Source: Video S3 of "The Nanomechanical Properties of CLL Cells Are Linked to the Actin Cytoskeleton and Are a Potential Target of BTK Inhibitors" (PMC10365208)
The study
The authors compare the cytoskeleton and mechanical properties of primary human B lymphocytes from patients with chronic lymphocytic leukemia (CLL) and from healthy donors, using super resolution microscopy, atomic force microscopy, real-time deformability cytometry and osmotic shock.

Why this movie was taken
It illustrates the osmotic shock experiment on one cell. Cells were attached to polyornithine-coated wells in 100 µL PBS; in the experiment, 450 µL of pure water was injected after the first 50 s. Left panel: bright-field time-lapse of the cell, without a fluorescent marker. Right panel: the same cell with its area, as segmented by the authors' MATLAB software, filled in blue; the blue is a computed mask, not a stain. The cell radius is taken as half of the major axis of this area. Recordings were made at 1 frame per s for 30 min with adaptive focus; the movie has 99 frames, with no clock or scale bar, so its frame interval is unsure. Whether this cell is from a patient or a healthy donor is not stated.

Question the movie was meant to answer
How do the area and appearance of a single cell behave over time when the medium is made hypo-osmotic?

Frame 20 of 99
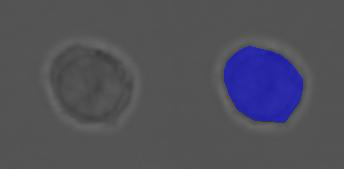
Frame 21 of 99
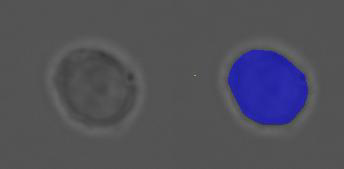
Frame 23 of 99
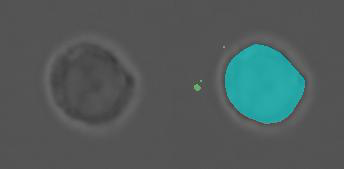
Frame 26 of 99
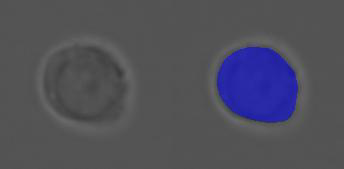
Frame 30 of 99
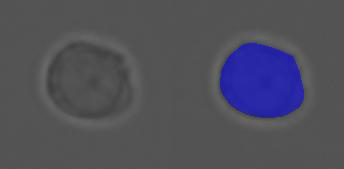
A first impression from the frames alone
Expansion goes on far too long for simple water equilibration and shows no volume recovery. Seen: mask area is about a fifth above baseline at frame 20, then keeps rising to about 50-60% at frame 99, with no shrinkage. If the 99 frames span the 30 min recording (uncertain), most of the gain takes many minutes. Known: water crosses lymphocyte membranes much faster than that, and under milder hypotonic shock lymphocytes usually release K+ and Cl- and shrink back. Inference: after a fast phase, the cell may be limited by slow yielding of cortex and membrane reservoir, by slow mixing of the injected water, or by leak-driven (Donnan) swelling because pumps and volume-regulatory channels fail in PBS without nutrients. If so, the late slope would report mechanics or ion leak, not water permeability.

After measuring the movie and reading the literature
Slow cell swelling, already plotted, possibly ordinary osmosis
One lymphocyte in strongly diluted saline keeps swelling to the end of the movie without shrinking back; the paper already plots such a minutes-long rise, and because the movie has no clock it cannot show whether anything beyond ordinary water entry slows this cell.

Seen, in 1 of 1 cell: area is about 19% above baseline near frame 20 and 60% above at the end, with two thirds of the gain coming later and no sustained shrinkage. The unmasked left panel gives the same course at about 50%, so mask and focus do not create it. Two measurements qualify this. The area stalls around frames 30-45, and the edge measure stops rising over the last 20 frames, so growth to the very end rests on mask and halo.

Not seen: the cause. The tests that would decide it cannot be run here. The movie has no clock, the bath was not traced and volume was not measured in three dimensions.

The claim that expansion is far too long for simple water equilibration does not follow from a time scale of minutes. After about 5.5-fold dilution the driving force near equilibrium is small and much water must enter. With the Jurkat permeability, a plain osmometer gives time constants of 3.6-4.6 min and radius ratios of 1.33-1.46 over 15 min, near the paper's medians of 3.8 min (37 healthy) and 4.8 min (39 CLL) and the healthy ratio of 1.39. The CLL ratio of 1.68 is above what this model allows.

For this cell the result depends on the clock. If frames 5-9 mark the 50 s injection, the interval is 10-12 s; the Jurkat value then predicts a final radius ratio of 1.41-1.46, and 1.22-1.26 is observed. Prediction and cell agree only near 2.2 s per frame. With permeability free the curve fits to 0.8%, but the residuals are autocorrelated and the stall is missed. Mixing alone fits worse; mixing with a lower dilution fits moderately. Other cells are far more permeable, so the Jurkat value may be too low. I therefore put passive permeability at about 50%, and neither it nor the slow-yielding, mixing or leak readings is established.

The source paper already shows the finding: progressive swelling over the first 10 min in the text and a rise to a plateau over 15 min in Fig. 3B. Its fitted function can only rise, so it does not test recovery. Figures S9 and S10 could be read only as legends.

One caution, from this cell only: half the major axis reaches 86% of its gain by frames 26-31, when area has reached 50%, because the cell is then elongated. Its time constant is 15 frames against 47 for the area-based radius. Overall: real, already plotted, and possibly ordinary.

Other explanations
1. Slow mixing of the injected water, about 20%. Tested by model: at Jurkat Lp and the full 5.5-fold dilution, mixing alone fits poorly (residual 0.028-0.036); with a lower effective dilution of about 3 and mixing times of 48-289 s it fits better (0.0126-0.0138), still worse than the permeability model. No bath tracer exists.

2. Slow yielding of cortex or membrane reserve, or an unusually low water permeability, about 15%. For: if the clock is 10-12 s per frame, apparent Lp is 0.025-0.036 at fixed area, 4-6 times below Jurkat; stall at frames 30-45; outline angular early, round later. Untested: no tension or actin data.

3. Leak-driven (Donnan) swelling, about 5%. Not needed for this cell (volume ratio 2.02, below the ideal 3.25-3.9), not excluded.

4. Flattening or spreading, about 7%. No z data.

5. Focus or mask artefact, about 3%. Edge and halo also rise, but by less than the mask.

Absent volume recovery: cause untested. Recalled, not opened: older work on poor volume recovery in human B cells; not found with the search tool, so only a lead.

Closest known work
PMC10365208 (source; opened) is the nearest: same experiment, same slow rise, with time constants. What is left beyond it is only the comparison with a passive osmometer and the note on the major-axis metric; neither is a new biological finding.

PMC6952789 (opened): Jurkat, Lp 0.148, Vb/V0 0.496 at 22 C. Same passive water flow; differs in being a T-cell line shrinking in hypertonic DMSO.

PMC3161049 (opened): COS-7 swelling at 157 mOsm, Lp 1.87 at 22 C, and cites granulocytes at 6.05. Permeability varies by more than tenfold between cells and can be higher for inflow, so the Jurkat value may be too low for swelling; this speaks against my preferred reading. COS-7 also recover volume.

PMC11599563 (opened): volume recovery takes about 30 min in other cell lines and is impaired without LRRC8A; different cells, longer treatment.

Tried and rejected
Nuclear radius: automatic ring fit visibly wrong in frames 26-50; no nuclear claim.

Parameter-free Jurkat prediction at the likely clock: came out against simple permeability. First mixing test used a higher Lp (0.3); repeated with the Jurkat value.

Clock: if frame 5 is the 50 s injection, the interval is 10-12 s and the movie 16-20 min, matching the 20 min of Fig. 3A; trimming or uneven sampling cannot be excluded.

Searches for B-cell volume recovery did not return the classic papers. Supplement images could not be opened.

